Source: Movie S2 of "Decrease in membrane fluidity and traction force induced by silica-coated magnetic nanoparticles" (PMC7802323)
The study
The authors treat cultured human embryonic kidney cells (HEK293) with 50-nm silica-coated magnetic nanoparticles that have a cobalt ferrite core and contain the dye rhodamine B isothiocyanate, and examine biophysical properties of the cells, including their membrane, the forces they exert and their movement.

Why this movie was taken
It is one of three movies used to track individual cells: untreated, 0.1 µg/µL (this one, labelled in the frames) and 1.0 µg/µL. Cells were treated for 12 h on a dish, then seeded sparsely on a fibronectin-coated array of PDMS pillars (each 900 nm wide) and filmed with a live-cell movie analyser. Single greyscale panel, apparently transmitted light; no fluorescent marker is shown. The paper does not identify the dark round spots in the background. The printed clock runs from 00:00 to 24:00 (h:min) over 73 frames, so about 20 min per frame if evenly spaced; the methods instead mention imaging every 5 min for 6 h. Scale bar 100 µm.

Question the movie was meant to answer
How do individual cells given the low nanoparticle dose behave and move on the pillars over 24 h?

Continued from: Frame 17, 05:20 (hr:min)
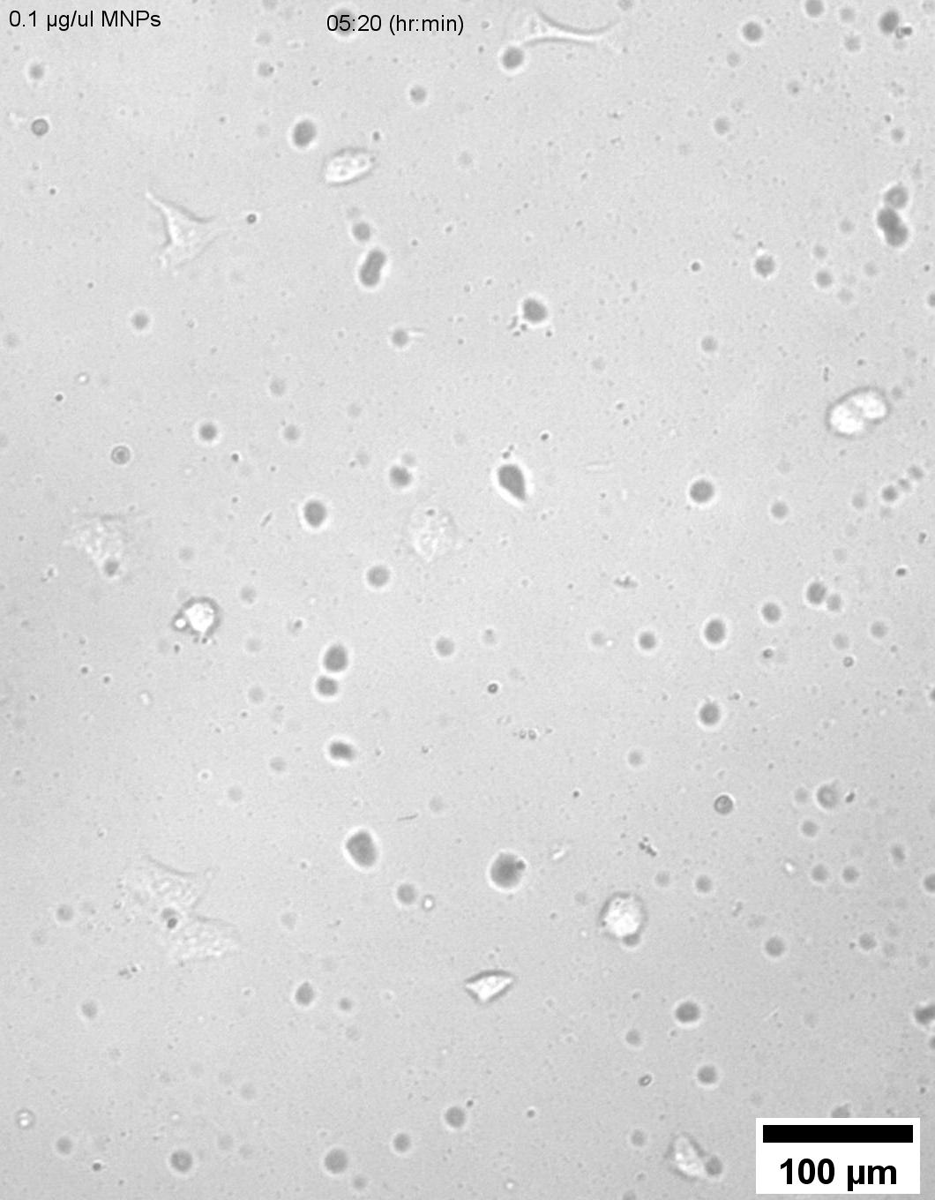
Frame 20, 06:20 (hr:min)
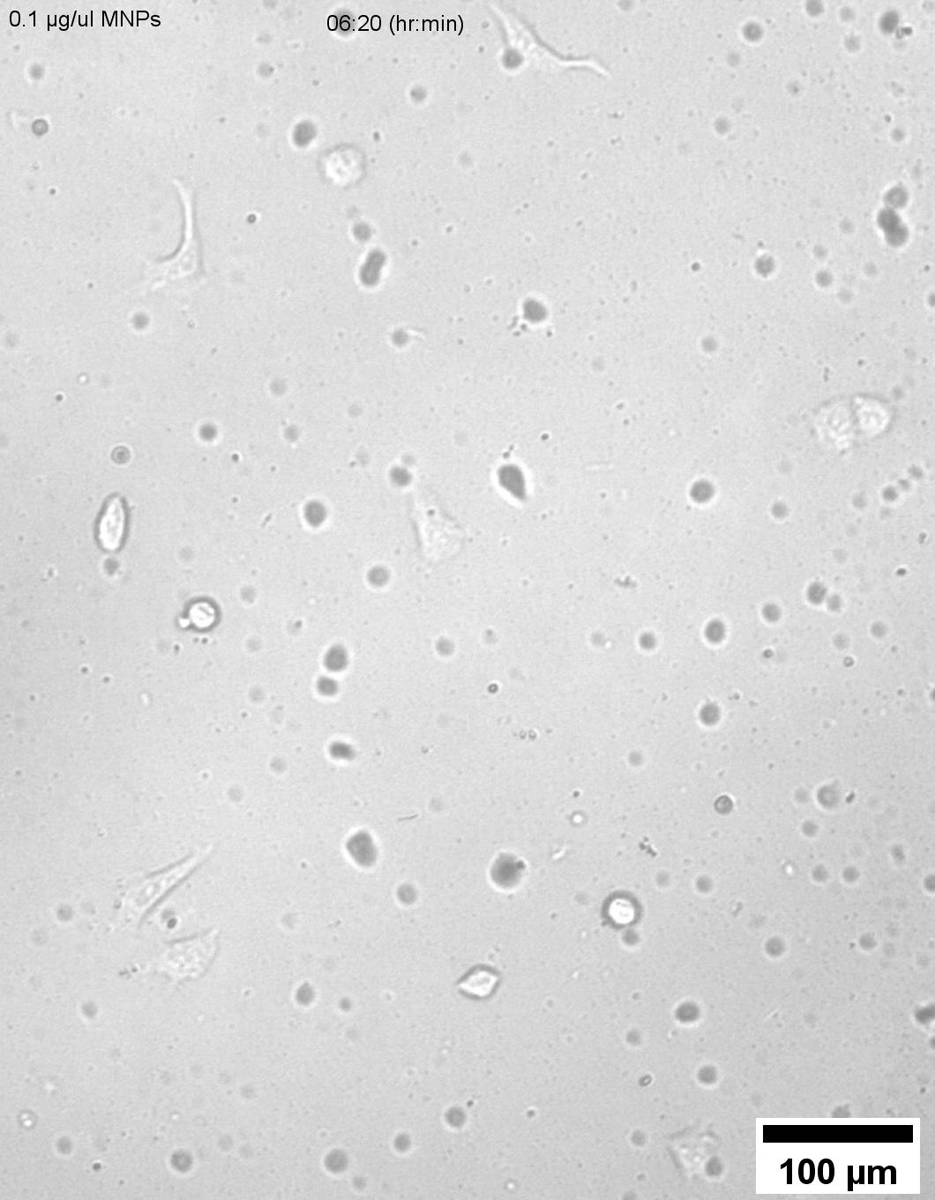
Individual cells now take opposite courses, some flattening while others let go of the substrate. The far-right pair thins by 05:40 and, at 06:20, lies as two granular cells with a clear boundary, so its delayed respreading now supports division. The lower-left daughters break visible contact, the upper narrowing to a spindle about 80 µm long, probably through opposing traction.

The left cell stays spread until 06:00, then within 20 min contracts to a refractile oval about 20 × 40 µm. The lower-right cell first pushes out a point, then rounds over 40 min into a dark-rimmed ball. Either could be entering mitosis, but contraction or injury also fits; daughters would decide. The low refractile cell rounds by 06:00 yet is pointed again by 06:20, so rounding can be reversible adhesion loss.

The upper-left cell reverses direction, its body shifting about 20 µm downward and trailing a long upper tail. The cell with the satellite becomes smooth and round again, so its lumpiness did not lead to spreading.

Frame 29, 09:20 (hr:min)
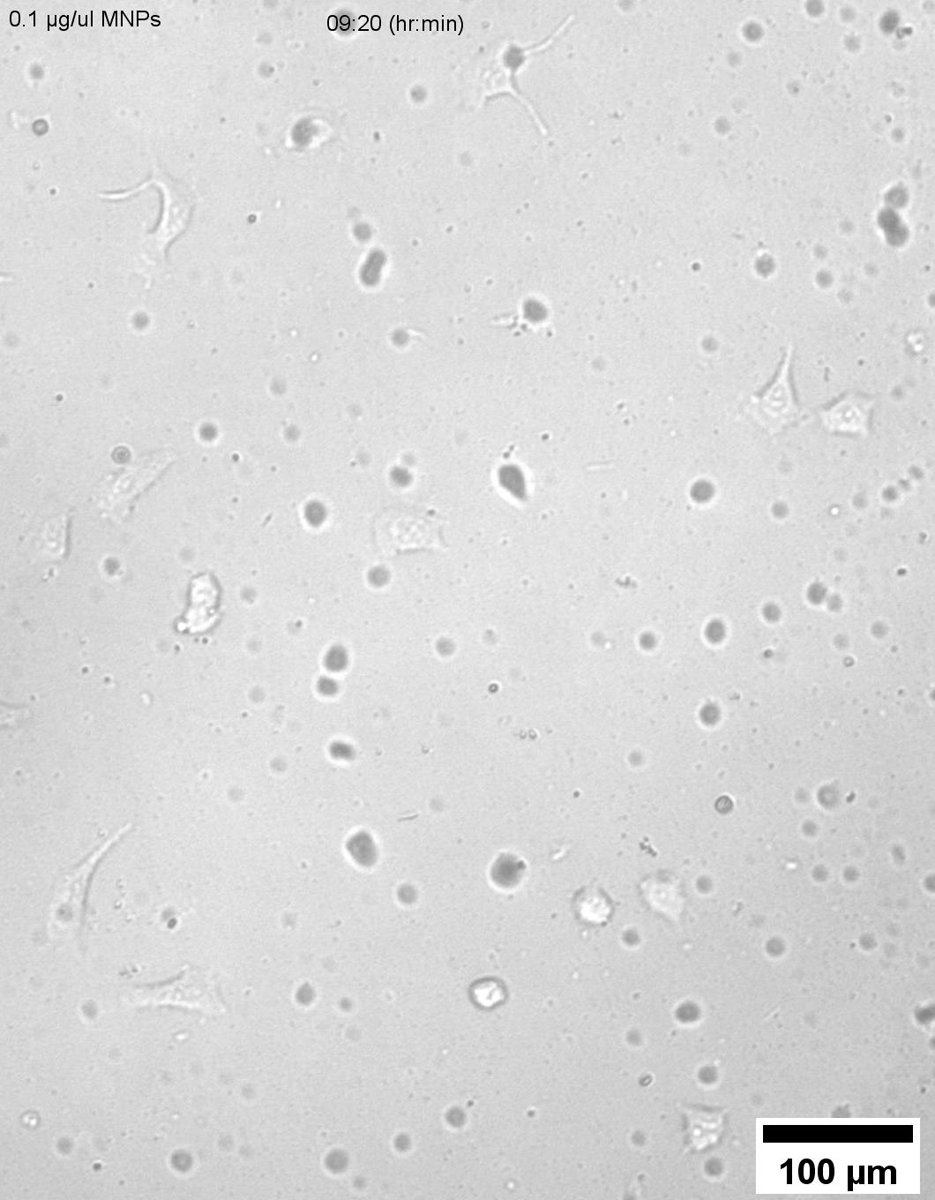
Three more cells have probably divided almost together, resolving the ambiguous rounding at 06:20. The lower-right ball becomes two blebbed lobes by 06:40, loses its blebs to form a still-thick pair by 07:20 and ends as bodies about 50 µm apart. The left cell rounds fully, becomes two linked bodies at 07:00, then two cells that stretch into spindles, meet at 08:40 and part again. Rebuilt adhesions and opposing traction probably separate these daughters. The cell with the satellite also becomes two-lobed at 06:40, so its roundness was not simply failed attachment; that pair remains thick and joined, and may be slow to respread. At this low dose, cells can evidently still divide and re-adhere.

The lower-left daughters touch again from 07:40 to 08:20 before separating, so contact is reversible. The far-right pair also parts by 09:20. The upper-left cell again reverses, moving about 25–30 µm upward, while the low refractile cell rounds without visibly dividing.

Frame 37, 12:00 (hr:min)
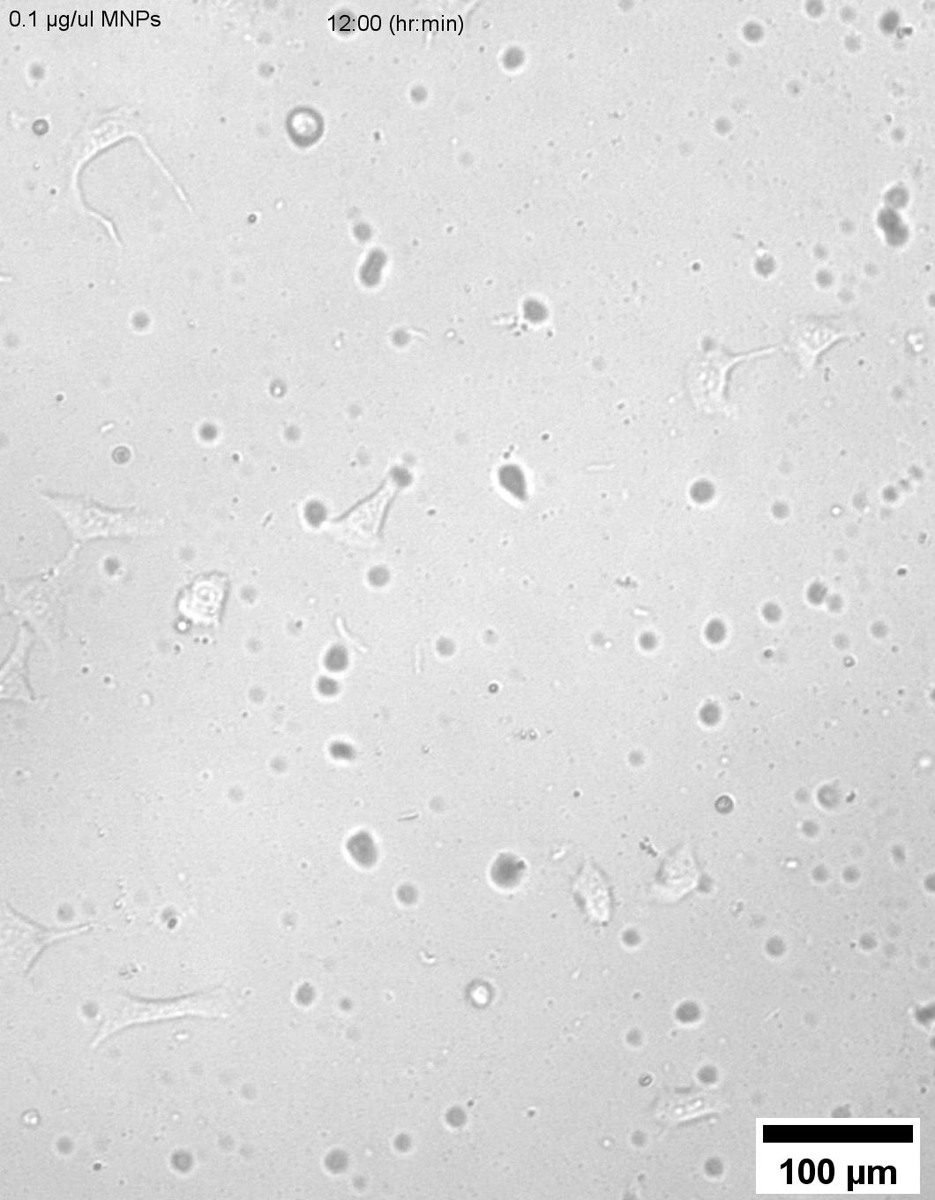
Persistent migration now stands out beside slower reshaping. The upper-left cell moves its body about 55 µm up and left: it withdraws its left process by 10:20, then broadens a new front and drags one long tail, then two. By 12:00 it is an arch with a smooth concave rear, suggesting that the front outruns release of two anchored corners, with myosin tension drawing in the edge between them. The top cell migrates out through the top edge by about 12:00.

The central cell extends a long rightward process by 10:40 but loses it, ending as a triangle about 30 µm to the left, so that protrusion did not set its course. The far-right daughters travel up and left, repeatedly touching and separating, and are linked by a thin process at 12:00.

The cell near the top rounds between 11:00 and 11:40, possibly for mitosis. The low refractile cell becomes jagged and shrinks by 10:40, suggesting death or detachment. The satellite-associated pair now has one compact outline; my division reading is less secure, since failed cytokinesis or overlapping daughters could both explain it.

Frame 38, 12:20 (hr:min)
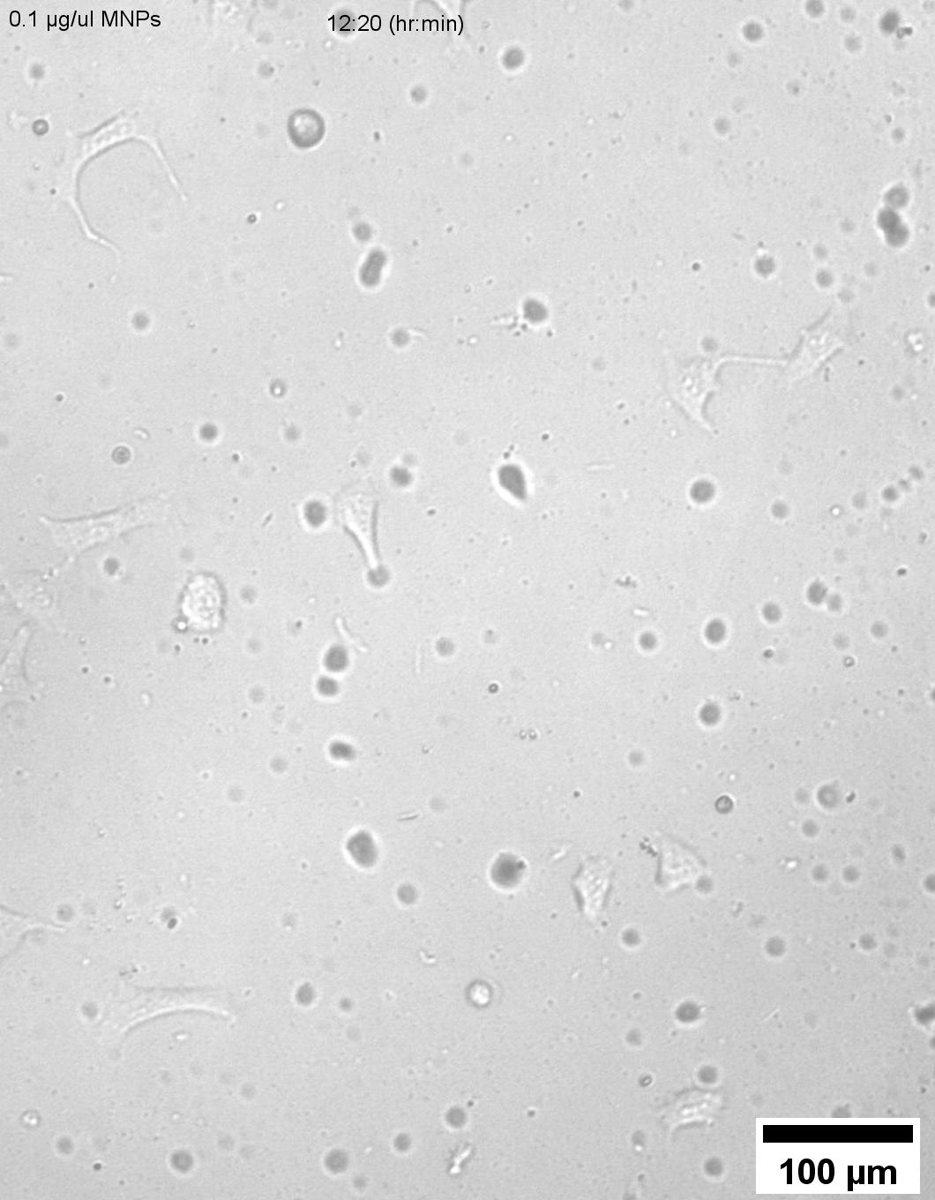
The central cell flips its polarity without travelling. Its 12:00 triangle, anchored at the upper right and left, becomes a club about 60 µm long within 20 min, with the body broad above and a single process running downward, while its centre shifts only slightly. Contraction probably released the old corners as actin growth or a retained adhesion made the new tail. The tips end at stationary dark spots both before and after, perhaps because these offer firmer anchorage, though chance overlap is possible.

The far-right daughters stay linked as they shift and lengthen, and their process is now a straight strand, suggesting tension from opposing traction. The lower-left spindle bows into an arch with a smooth concave lower edge, like the upper-left cell, whose own two arms persist with only slight shortening of one.

The cell near the top remains round after at least 40 min and has not divided, so mitosis is unconfirmed. The satellite-associated cell or pair becomes a compact granular oval, still with no daughter boundary.

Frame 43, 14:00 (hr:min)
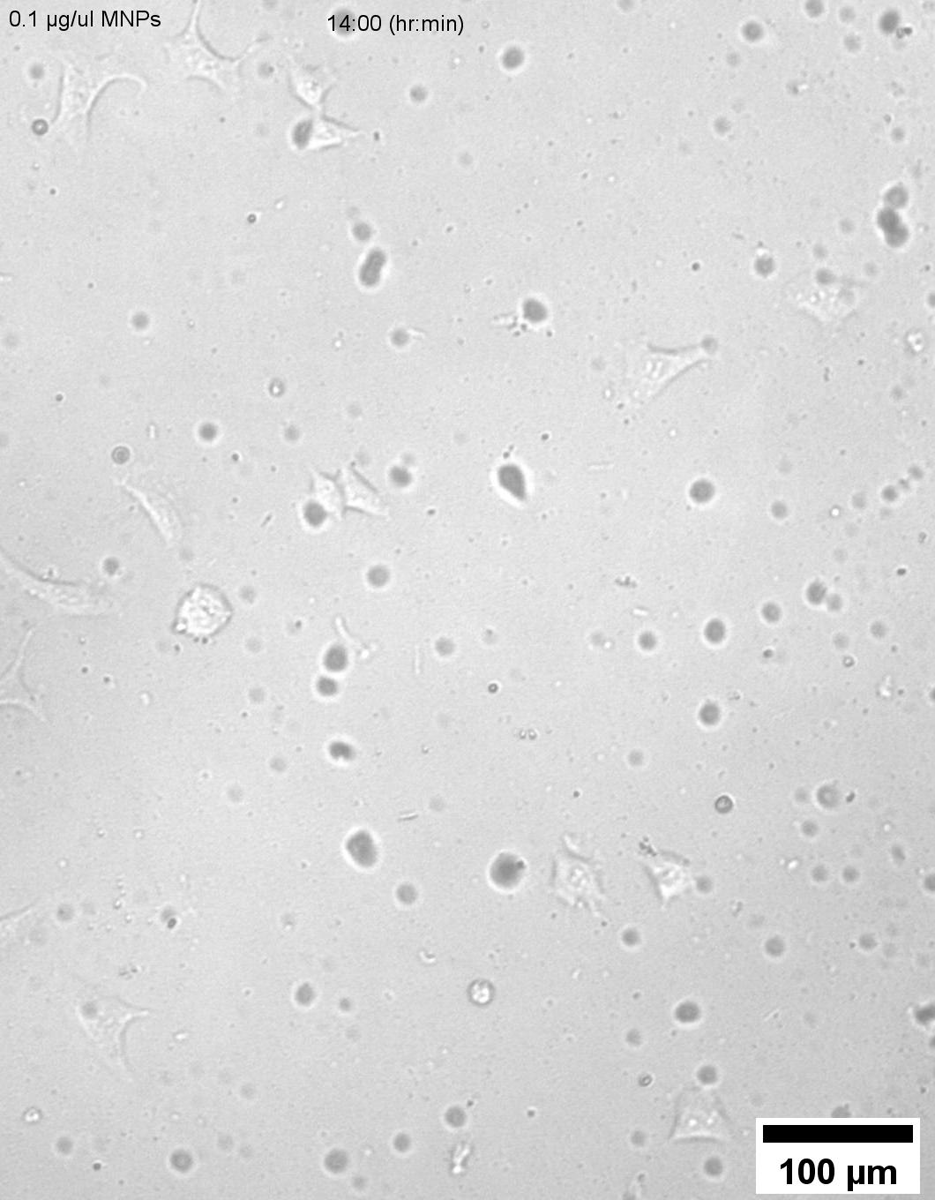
Two cells complete mitosis and their daughters re-grip the fibronectin within this interval. The round cell near the top already pinches off a bright lobe at 12:40 and is a clearly linked pair at 13:00, settling my doubt about its mitosis, and flattens into touching daughters. The central cell releases its lower process by 12:40, rounds at 13:00, becomes a sphere at 13:20, cleaves by 13:40 and yields two angular daughters by 14:00. So its changing polarity at 12:20 may partly have been adhesion loss before mitosis, though it was also changing shape hours earlier.

The far-right daughters lose their taut strand between 12:40 and 13:00, each compacting, then separate from about 80 to 115 µm. Their opposing traction probably broke or detached it. The upper-left cell moves about 40 µm upward as its long rear arms shorten, consistent with delayed rear release, while another spread cell migrates in from the top edge between it and the near-top pair.

The satellite-associated cell or pair stays in place, rounder and knobbly, probably from blebbing; failed division or injury both remain possible.

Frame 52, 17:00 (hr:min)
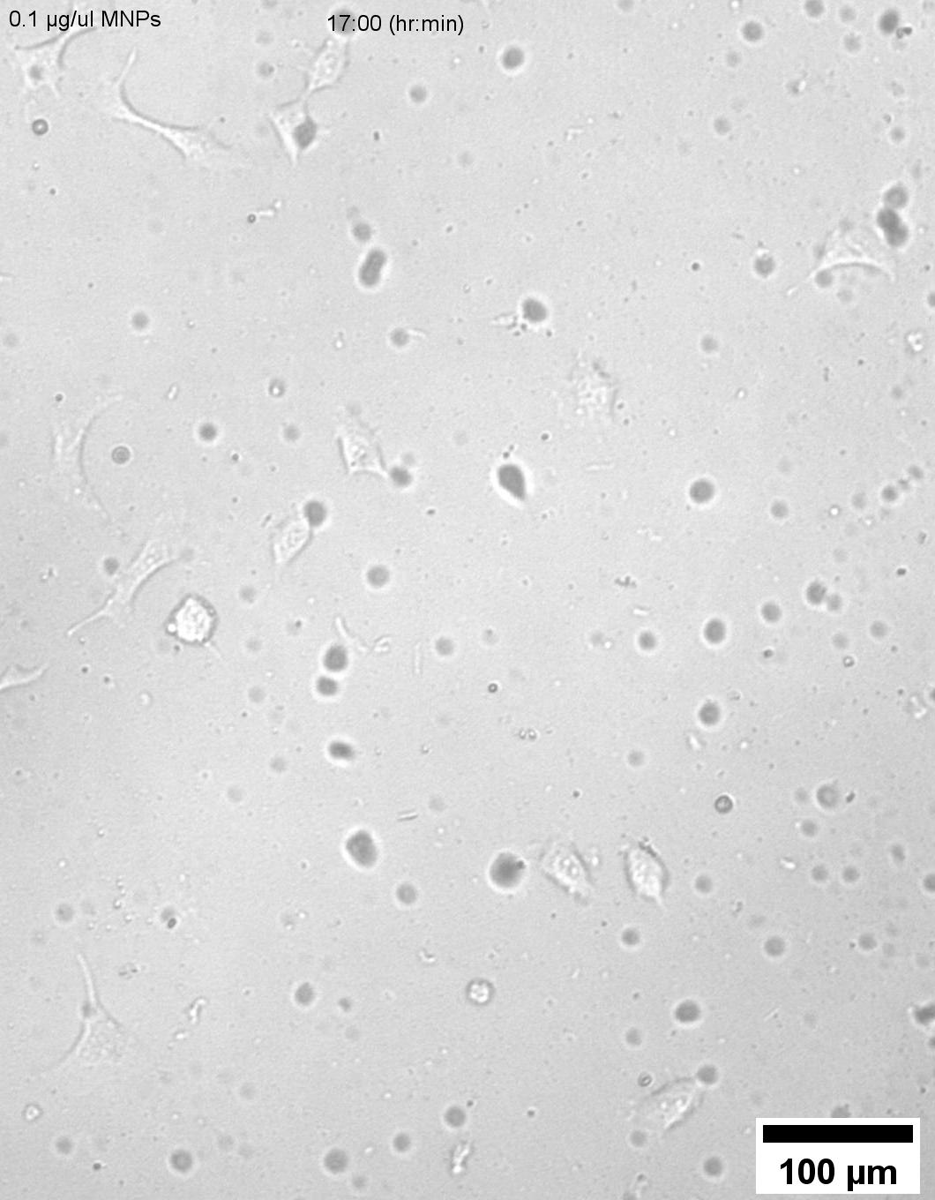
A further cell divides while daughters of the recent divisions go their separate ways. The upper-left cell, spread over a dark spot until 15:40, draws toward the top-left corner by 16:00, is a dark-rimmed sphere about 25 µm across at 16:20 and two blebbed lobes at 16:40. By 17:00 one daughter is flat again over the same spot and still joined upward by a neck, so rounding, cleavage and re-adhesion together take about an hour.

The central pair is still joined by a narrow neck at 14:40, but it splits by 15:00 and stands about 70–75 µm apart at 17:00, each cell beside its own dark spot. Traction in opposite directions probably broke the link. The far-right sisters go from roughly 115 to 200 µm apart. The nearer one stretches into an arch by 15:00, its rear arm still reaching a dark spot at 16:20. That arm then releases, and the cell shortens into a ragged, granular body, as expected when myosin tension overcomes a late-holding adhesion. Its sister advances up and right.

The lower-right pair touches again at 15:40–16:00 and at 16:40, parting each time. One left daughter becomes a thin crescent about 65 µm up and left, briefly meeting its neighbour around 16:20–16:40. The satellite-associated cell or pair stays put and compacts slightly, with no daughter boundary, which keeps failed division or injury open beside delayed respreading.

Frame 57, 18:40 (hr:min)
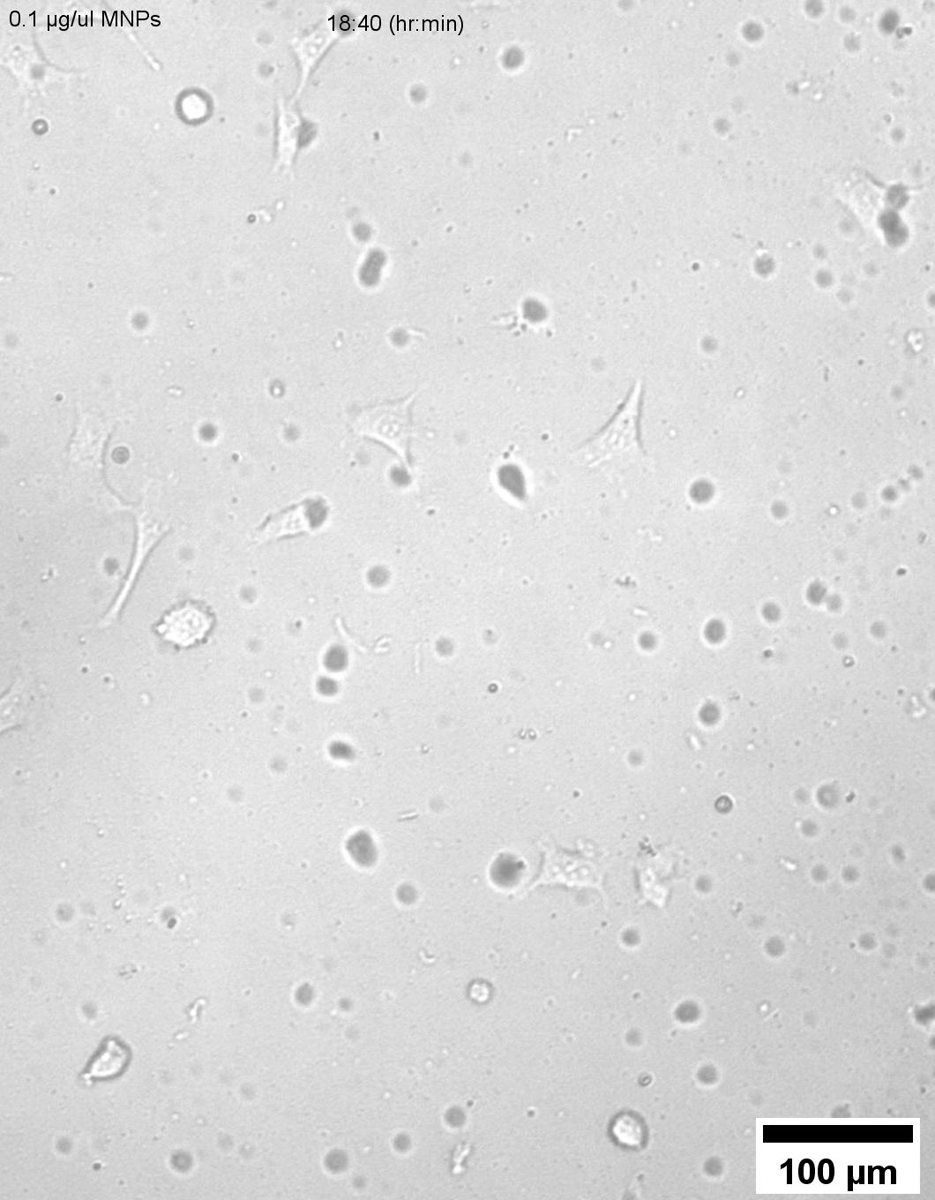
Three spread cells now round up almost together, probably entering mitosis. The long-tailed cell that came in from the top edge still spans much of its arch at 18:00, shortens to a refractile spindle beside one of the near-top daughters by 18:20, and at 18:40 is a sphere about 25 µm across, some 40 µm from the spindle. The lower-left and bottom cells stay flat until 18:20, then become thick, refractile bodies within 20 min; the lower-left one keeps a pointed tail. Adhesion disassembly plus rising cortical tension would explain this speed. None has cleaved, so daughters remain the test.

Other cells keep migrating or reshaping. The nearer far-right sister re-extends into a concave-sided triangle, so its earlier collapse was reversible, while the other loses its rear arm and advances upward. The lower central daughter leaves its dark spot by 17:40, then extends back over it, hinting at local anchorage without proving it.

The satellite-associated body lengthens again, from about 36 to 42 µm, with a spiky margin, so its shrinkage was not progressive; it still has not flattened.

